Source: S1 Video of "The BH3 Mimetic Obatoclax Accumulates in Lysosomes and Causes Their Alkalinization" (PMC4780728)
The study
Obatoclax was developed as a BH3 mimetic, an antagonist of Bcl-2 family apoptosis regulators. The authors use eight human ovarian cancer cell lines to examine how it acts, including tests of cell death, autophagy and lysosomes.

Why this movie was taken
It is part of the live confocal imaging of lysosomal pH. Ovcar-5 cells were loaded with LysoSensor Green DND-189 (green), a pH-sensitive dye for acidic compartments; its fluorescence falls when its surroundings become more alkaline. There are two panels side by side, labelled in the frames: left, vehicle; right, 120 nM obatoclax. They show different fields of cells. One image was taken every minute; the caption says for 1 hour, while the caption and the printed text also give 70 min of real time, compressed 750-fold. There is no running clock or scale bar, and the exact moment of drug addition is not marked. Some movie frames are repeats.

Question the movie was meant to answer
How does LysoSensor Green fluorescence behave over time in cells given obatoclax compared with cells given vehicle?

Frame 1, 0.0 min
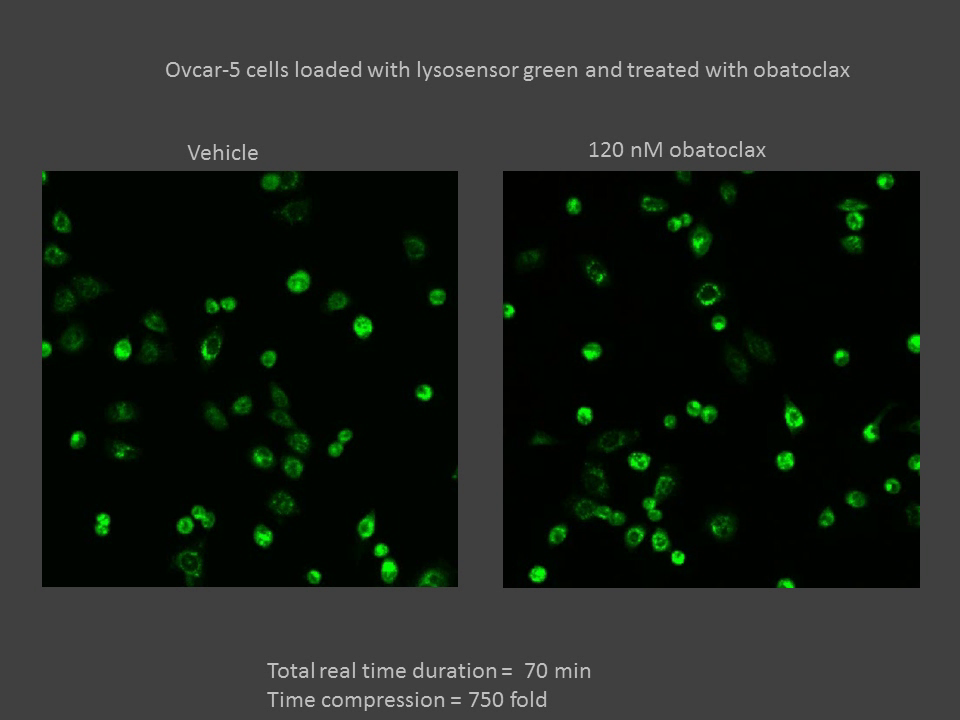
These Ovcar-5 cells keep a population of acidic lysosomes, and LysoSensor reports on them here. In mammalian cells generally, the V-ATPase spends ATP to pump protons into the lysosome, while counter-ion fluxes limit the opposing voltage and proton leak balances the pumping. The resulting pH of about 4.5-5 activates the hydrolases that digest endocytosed and autophagic cargo. LysoSensor, a weak base, is trapped and brightened by protonation, so its signal depends on continued acidity. The experiment asks whether obatoclax disturbs this balance. It is known as a Bcl-2 family antagonist, but its prodigiosin-like structure makes proton transport or lysosomal trapping of the drug itself plausible, which is my conjecture at this point.

At this first time point, lysosomes in both populations hold acid. Flattened cells show separate puncta, often ringing a dark nucleus, as expected for perinuclear lysosomes. Rounded cells glow more strongly and diffusely, probably because their thicker, compact bodies stack lysosomes together, though some may be loosely attached, mitotic or unhealthy. Dye loading varies widely between neighbours, so each cell is best judged against its own start. The obatoclax field shows no obvious loss of acidity relative to vehicle, suggesting that any drug effect has yet to develop.

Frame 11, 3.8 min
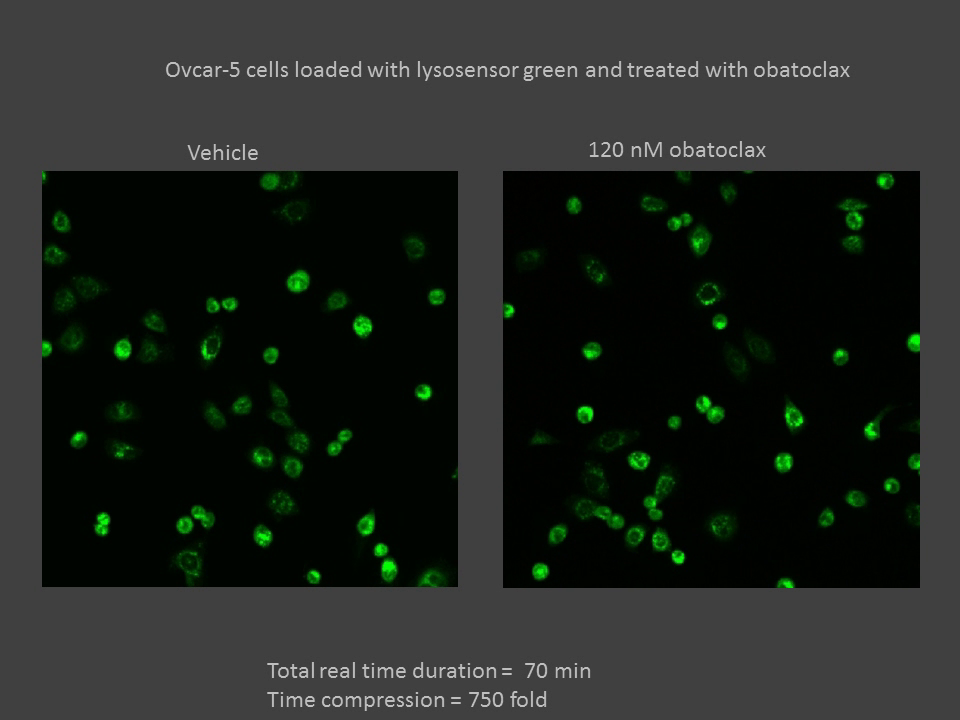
Lysosomes in the obatoclax-treated cells are already losing LysoSensor signal faster than those given vehicle. Stationary treated cells keep about 85% of their starting fluorescence and vehicle cells about 91%. The steepest loss is in thin, spread treated cells: the one whose lysosomes ring the nucleus, and a neighbour with scattered puncta, have each lost more than a quarter. The ring keeps its outline, so a focus shift is a poor explanation.

The vehicle loss shows that part of the dimming is not the drug. Bleaching, dye washing out, or the dye itself, a weak base that can alkalinize organelles (PMC5566985), could each do this. The extra loss in treated cells fits a rising luminal pH, because less protonated dye fluoresces less and can escape. A proton leak, a partial pump block or an accumulating weak base would all look the same here.

A few rounded treated cells, including a touching pair, shift position while staying bright. They are probably loosely attached and drifting, so their movement is not evidence of death.

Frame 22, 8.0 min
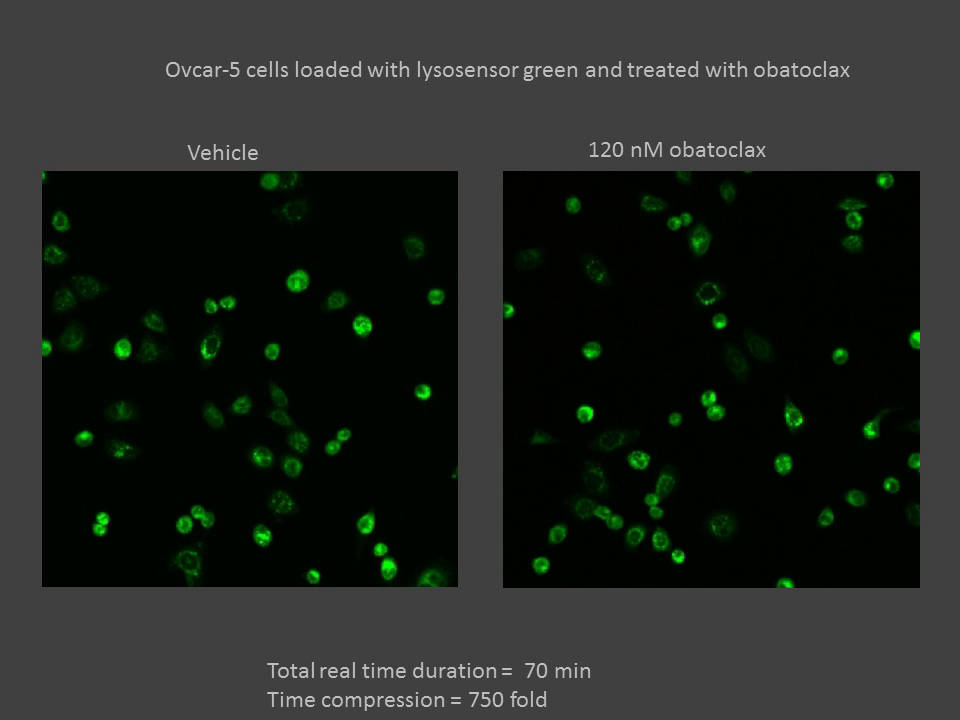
Lysosomes in the obatoclax-treated cells lose acidity signal quickly in these four minutes, and the gap from vehicle widens. Stationary treated cells are down to about three quarters of their starting LysoSensor signal, against about 86% in vehicle cells. The perinuclear ring and the neighbouring scattered puncta have fallen to little more than half. The puncta remain distinct, so these lysosomes are still acidic enough to hold dye.

The loss is rapid but graded. In other cells, strong proton-exchanging ionophores at high dose can dissipate lysosomal acidity within minutes. A partial fall at 120 nM fits a weaker leak, gradual drug accumulation, or a leak still being offset by V-ATPase pumping and luminal buffering. Because vehicle cells fade as well, only the excess can be credited to the drug.

Treated cells do not dim in step. A touching pair of rounded treated cells pivots while staying near its starting brightness, perhaps because these thick cells began close to the display's ceiling. Some rounded vehicle cells also shift, supporting loose attachment rather than a drug response.

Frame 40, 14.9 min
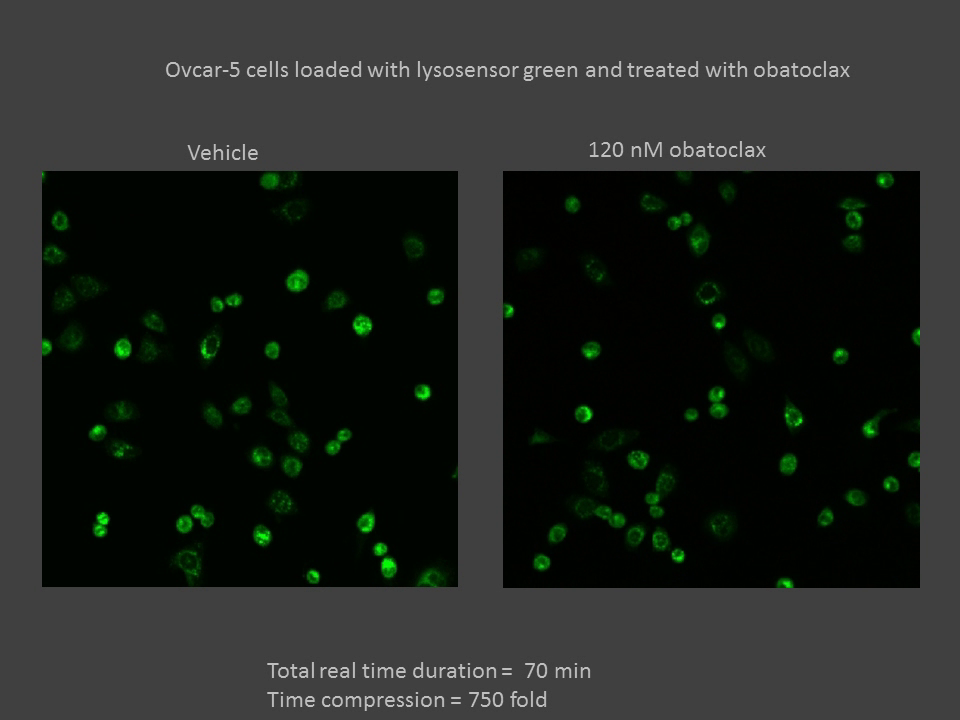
Lysosomes in the obatoclax-treated cells keep losing LysoSensor signal, though more slowly than in the first minutes. Stationary treated cells are at about two thirds of their start and vehicle cells at about 79%, so fading common to both fields and an extra loss in the treated field are now clearly distinct. The perinuclear ring has dropped below half of its starting signal, yet its separate puncta persist, so the lysosomes still hold a gradient and have not visibly broken down.

The shared, decelerating fall fits proton loss outpacing V-ATPase pumping at first and then approaching a new balance, which is my guess. A proton-carrying drug, lysosomal accumulation of a weak base or partial pump inhibition could each do this.

The rounded treated cells that held their signal earlier now join in: the touching pair falls by about a quarter as it drifts with a nearby small rounded cell. Another rounded treated cell dims while shifting and becoming slightly oval. Loosely attached vehicle cells drift too, so movement alone does not mark the drug.

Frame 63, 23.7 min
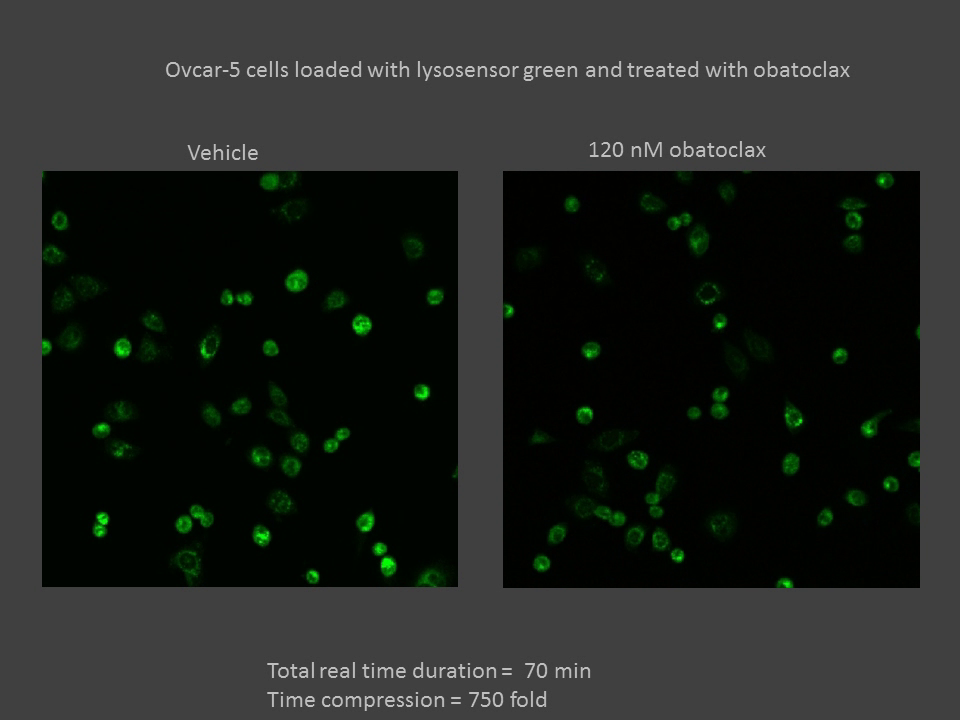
Lysosomes in the obatoclax-treated cells still hold acid, but their decline continues after the vehicle cells have nearly stopped fading. Over these nine minutes stationary treated cells go from about 69% to 63% of their starting LysoSensor signal, and vehicle cells from 79% to 76%. The excess loss is therefore growing slowly, without an abrupt step.

The flattening of the vehicle curve helps the reading, since a process common to both fields, such as dye washing out or bleaching, contributes less to each new step. Converting the loss to pH is harder. This dye brightens below about pH 5.2 (PMC2824706), so in a lysosome starting near pH 4.5 a rise of a few tenths removes only a modest part of the protonated fraction, while dye escape adds to the dimming. Faster pumping by the V-ATPase may be offsetting part of a leak, though this is my guess. The persistent puncta argue against widespread lysosomal rupture.

A pair of rounded vehicle cells drifts together with no more than the general fading, again consistent with loose attachment rather than drug action.

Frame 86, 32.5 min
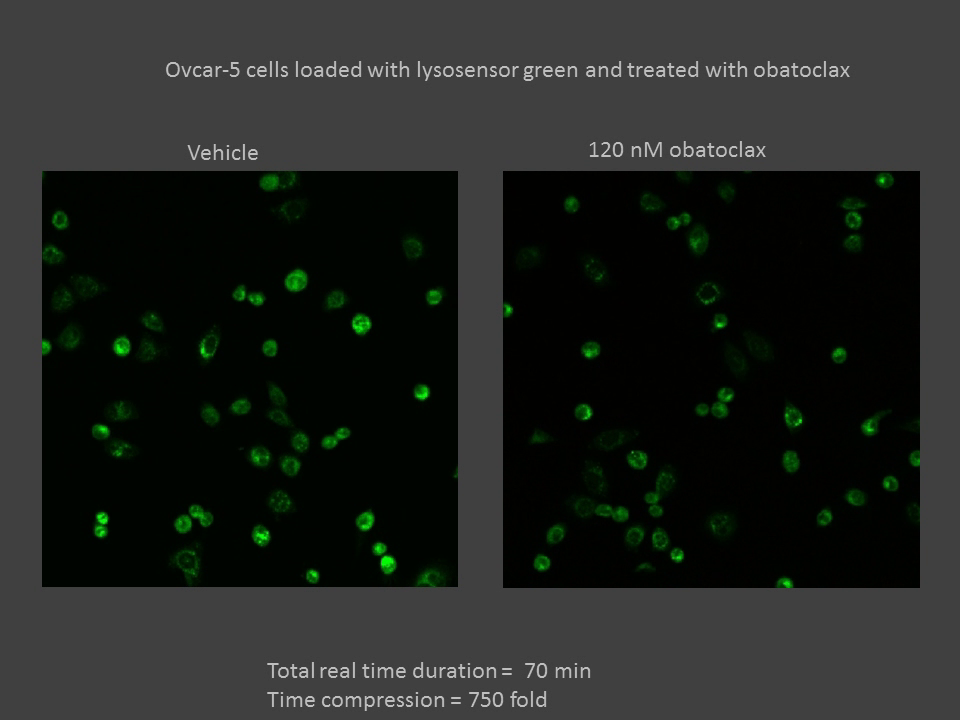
Lysosomes in the obatoclax-treated cells lose a little more acidity signal while keeping their puncta and perinuclear ring. Stationary treated cells fall from about 63% to 58% of their starting LysoSensor signal, and vehicle cells only from 76% to 73%, so this interval adds modestly to a drug-associated excess.

The slowing course suggests that the lysosomes are nearing a balance in which V-ATPase pumping almost matches proton leak, so pH creeps rather than collapses. That is a guess, because LysoSensor intensity is not a calibrated pH.

Treated cells show no widespread shrinkage or blebbing, and flattened cells stay spread, so the lysosomal change precedes visible death. Apoptosis triggered through Bcl-2 proteins often takes hours, so its absence here does not rule out that pathway. One rounded treated cell is becoming oval with an uneven outline, for reasons the dye does not show.

A small rounded treated cell comes alongside the touching pair, and a vehicle pair drifts, again pointing to loose attachment. A thin labelled body also appears in the treated field, probably a cell or cell fragment settling into the focal plane.

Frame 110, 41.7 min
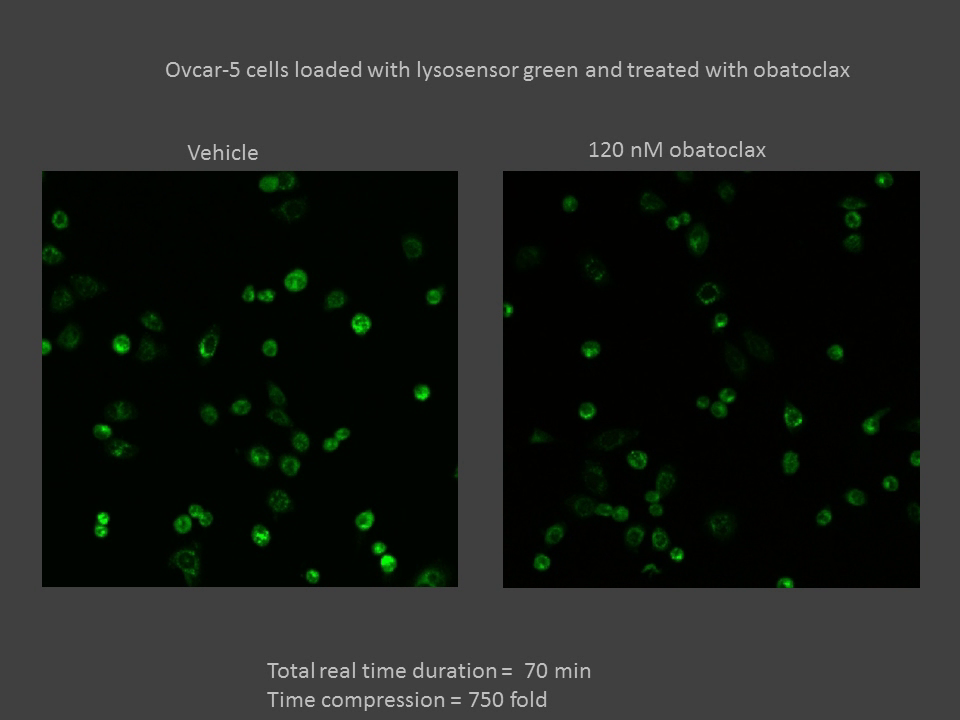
Lysosomes in both populations stay acidic and change little over these nine minutes. Stationary obatoclax-treated cells slip from about 58% to 55% of their starting LysoSensor signal, while vehicle cells stay near 72%. The treated cells' perinuclear ring and scattered puncta persist at this reduced level.

A remaining gradient constrains the mechanism only loosely. In astrocytes, an hour of bafilomycin, which blocks the V-ATPase, dims this same dye substantially (PMC7280249), so the size of the loss here cannot by itself tell pump inhibition from a leak or a trapped base. The slowing decline fits pumps that still work against an added load, which is a guess.

The thin labelled body in the treated field becomes a brighter, sharper crescent. It is probably coming into the focal plane or changing shape rather than acidifying, and whether it is a whole cell is uncertain. The oval treated cell lengthens a little further and its edge stays bumpy.

A vehicle pair rotates and drifts, and a few rounded treated cells shift slightly. Neither population shows widespread blebbing or shrinkage.

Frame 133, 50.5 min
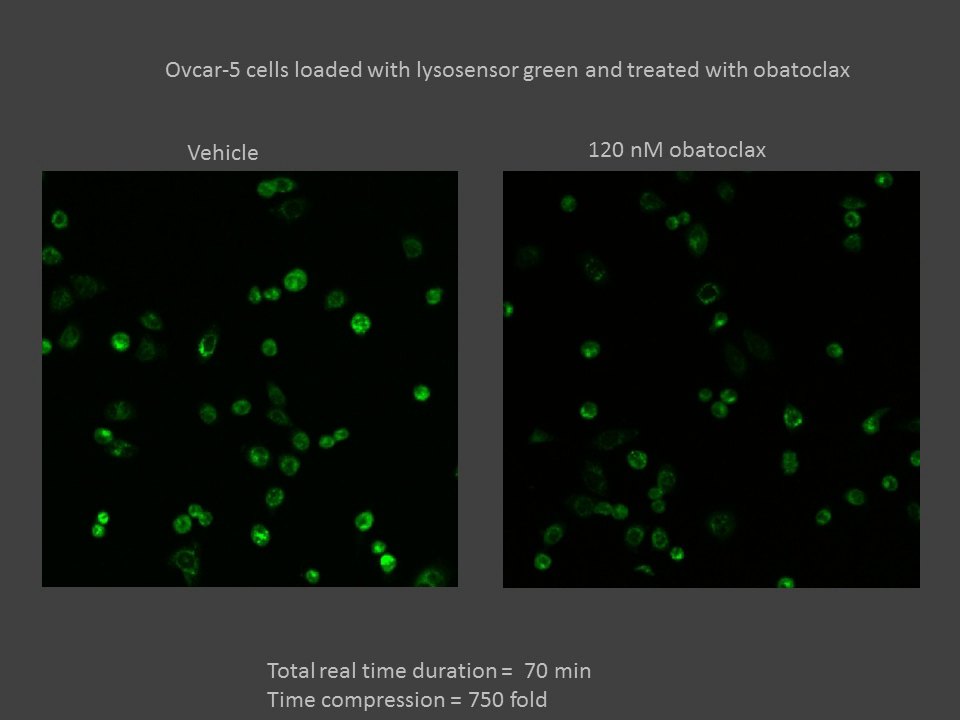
Lysosomes in the obatoclax-treated cells drift slightly lower while vehicle lysosomes no longer fade. Stationary treated cells fall from about 55% to 51% of their starting LysoSensor signal, and vehicle cells hold near 72%. The step is small, but vehicle cells do not share it. The perinuclear ring and the puncta of stationary cells persist, so if pumping and leak are close to balance, pH is probably still creeping up.

The clearer changes are in cell shape. A vehicle cell with scattered puncta draws into a smaller, rounder body, losing about a quarter of its area as its lysosomes crowd together and brighten. It may be retracting or losing adhesion; nothing here shows that it is entering mitosis or dying. Because this cell has no drug, its brightening shows that packing alone can raise the signal, so shape-changing cells are poor pH reporters.

In the treated field, the crescent-shaped body flattens into a thin wedge, supporting my view that its earlier brightening came from shape or focus. One small treated cell moves around its neighbouring pair with its signal little changed, consistent with loose attachment.

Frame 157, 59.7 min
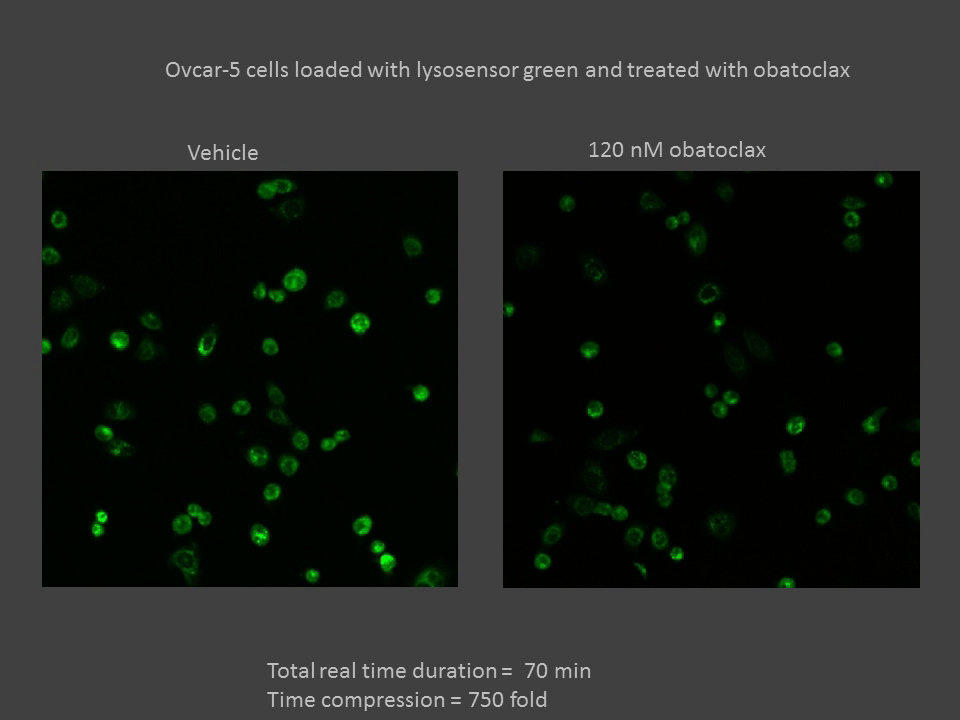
Lysosomes in the obatoclax-treated cells have reached a lower but steady level: stationary cells stay near half of their starting LysoSensor signal through these nine minutes, and vehicle cells stay near 72-73%. The ring and puncta persist, so the decline has become a plateau rather than a collapse, which fits continuing V-ATPase activity against an added load.

Partial alkalinization could still matter. In other cells, lysosomal proteases lose activity as pH rises, so autophagic cargo can build up before acidity disappears. This dye alone cannot show whether that is happening here.

The main visible event is a spread treated cell letting go of its attachment. This teardrop-shaped cell keeps its pointed process until about 55 min, then within two minutes pulls it in, shrinks by about a sixth and moves sideways as a compact body, its crowded lysosomes looking brighter. A spread vehicle cell also contracts more gradually, so retraction is not specific to the drug.

A vehicle pair rotates and drifts, a small treated pair closes up against a more spread neighbour, and the thin wedge-shaped body pivots. Neither population shows widespread blebbing or detachment.

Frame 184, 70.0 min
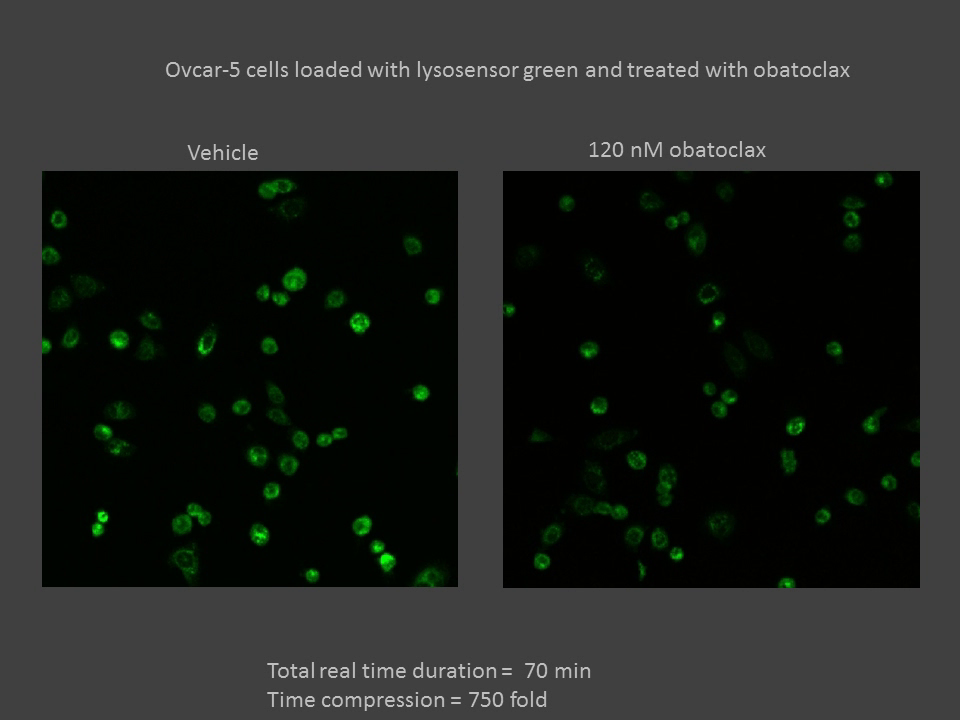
Lysosomes in both populations hold their reduced but stable gradients to the end. Stationary obatoclax-treated cells stay near half of their starting LysoSensor signal and vehicle cells near 73%. Nothing new can be read after about 64 min on this timescale, because the last image is simply held, so this interval adds only about four minutes of observation. The perinuclear ring and scattered puncta persist, the ring at little more than a third of its starting signal. Continuing V-ATPase pumping against an added leak or a trapped base could sustain this state, but that remains a guess.

Over the whole movie, the treated cells lose about half of their own starting signal and vehicle cells about a quarter, which favours partial alkalinization in the treated cells. Each cell is compared with itself, so uneven loading between fields does not explain the gap. Any rapid loss before the first image would be missed.

Movement stays local: a rounded treated cell shifts, the thin wedge-shaped body pivots and vehicle pairs drift slightly. Widespread blebbing or detachment is still absent, so this hour captures no wave of cell death.

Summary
In mammalian cells generally, the V-ATPase pumps protons into lysosomes against a steady leak, and the acidity trapped there activates digestive hydrolases. LysoSensor reports that acidity as puncta and perinuclear rings. At 0 min both populations hold strongly labelled lysosomes. Stationary obatoclax-treated cells then fall to about 75% of their own starting signal by 8 min, 58% by 32.5 min and 51% by 50.5 min, and stay there. Vehicle cells also fade, to about 86%, 73% and 72% at the same times. The treated cell with the clear perinuclear ring loses nearly two thirds, while some rounded treated cells hold their signal for the first 8 min before dimming.

Treated lysosomes probably settle at a higher pH while keeping part of their proton gradient, with pumping nearly matching an added load, though that mechanism is a guess. Puncta persist to the end, which argues against widespread rupture. In other cancer cells obatoclax accumulates in lysosomes (PMC4924745), and in thyroid cancer cells at higher doses it abolishes LysoTracker retention within about 30 min while LAMP2 puncta remain (PMC5085168). Rounded cells drift and some spread cells retract in both populations, without widespread blebbing or detachment.

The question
LysoSensor fluorescence falls faster and further in obatoclax-treated cells, by about half against about a quarter in vehicle cells. Both curves are steepest in the first 15 min. Vehicle levels off by about 30 min and treated cells by about 50 min. The ringed cell and other stationary treated cells at 0, 8, 32.5 and 50.5 min show this best, compared with stationary vehicle cells at the same times.

The movie answers the question in direction: there is an excess loss in treated cells, which fits partial alkalinization. The size in pH units is uncertain. Intensity is uncalibrated, the brightest cells start near the display's ceiling, drug addition is unmarked, and each condition is one field. The vehicle fading shows that bleaching, dye loss or the dye's own basicity contributes. Obatoclax itself fluoresces in the green channel (PMC5085168), which could hide some of the loss. The last image is held from about 64 min. The movie does not show how obatoclax acts, nor whether Bcl-2 proteins are involved.

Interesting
1. Spread cells round up in both populations. A vehicle cell with scattered puncta loses nearly half its area between 41.7 and 59.7 min while its lysosomes crowd and brighten, and a teardrop-shaped treated cell retracts its process within two minutes at about 55-57 min. I am confident of the shape change, but not its cause: retraction, mitotic entry or imaging stress. Imaging DNA and a membrane marker, with unilluminated controls, would separate these.

2. A treated cell that is round at 0 min elongates steadily, is already oval by 15 min, has an uneven edge by 32.5 min and looks lobed by 50.5 min, still holding acidic compartments. This could be cytokinesis, early blebbing or two overlapping cells, and my confidence is low. Imaging chromatin, annexin V and a membrane marker at higher magnification would tell.

3. Touching rounded cells move as units: a vehicle pair travels to a larger cell, and a small treated cell comes alongside a touching pair and moves around it. I am sure of the movement, not of lasting contact in the treated trio. Adhesion between cells may exceed adhesion to the substrate, or pairs may be recent daughters. E-cadherin blockade, a more adhesive coating and lineage imaging would test this.

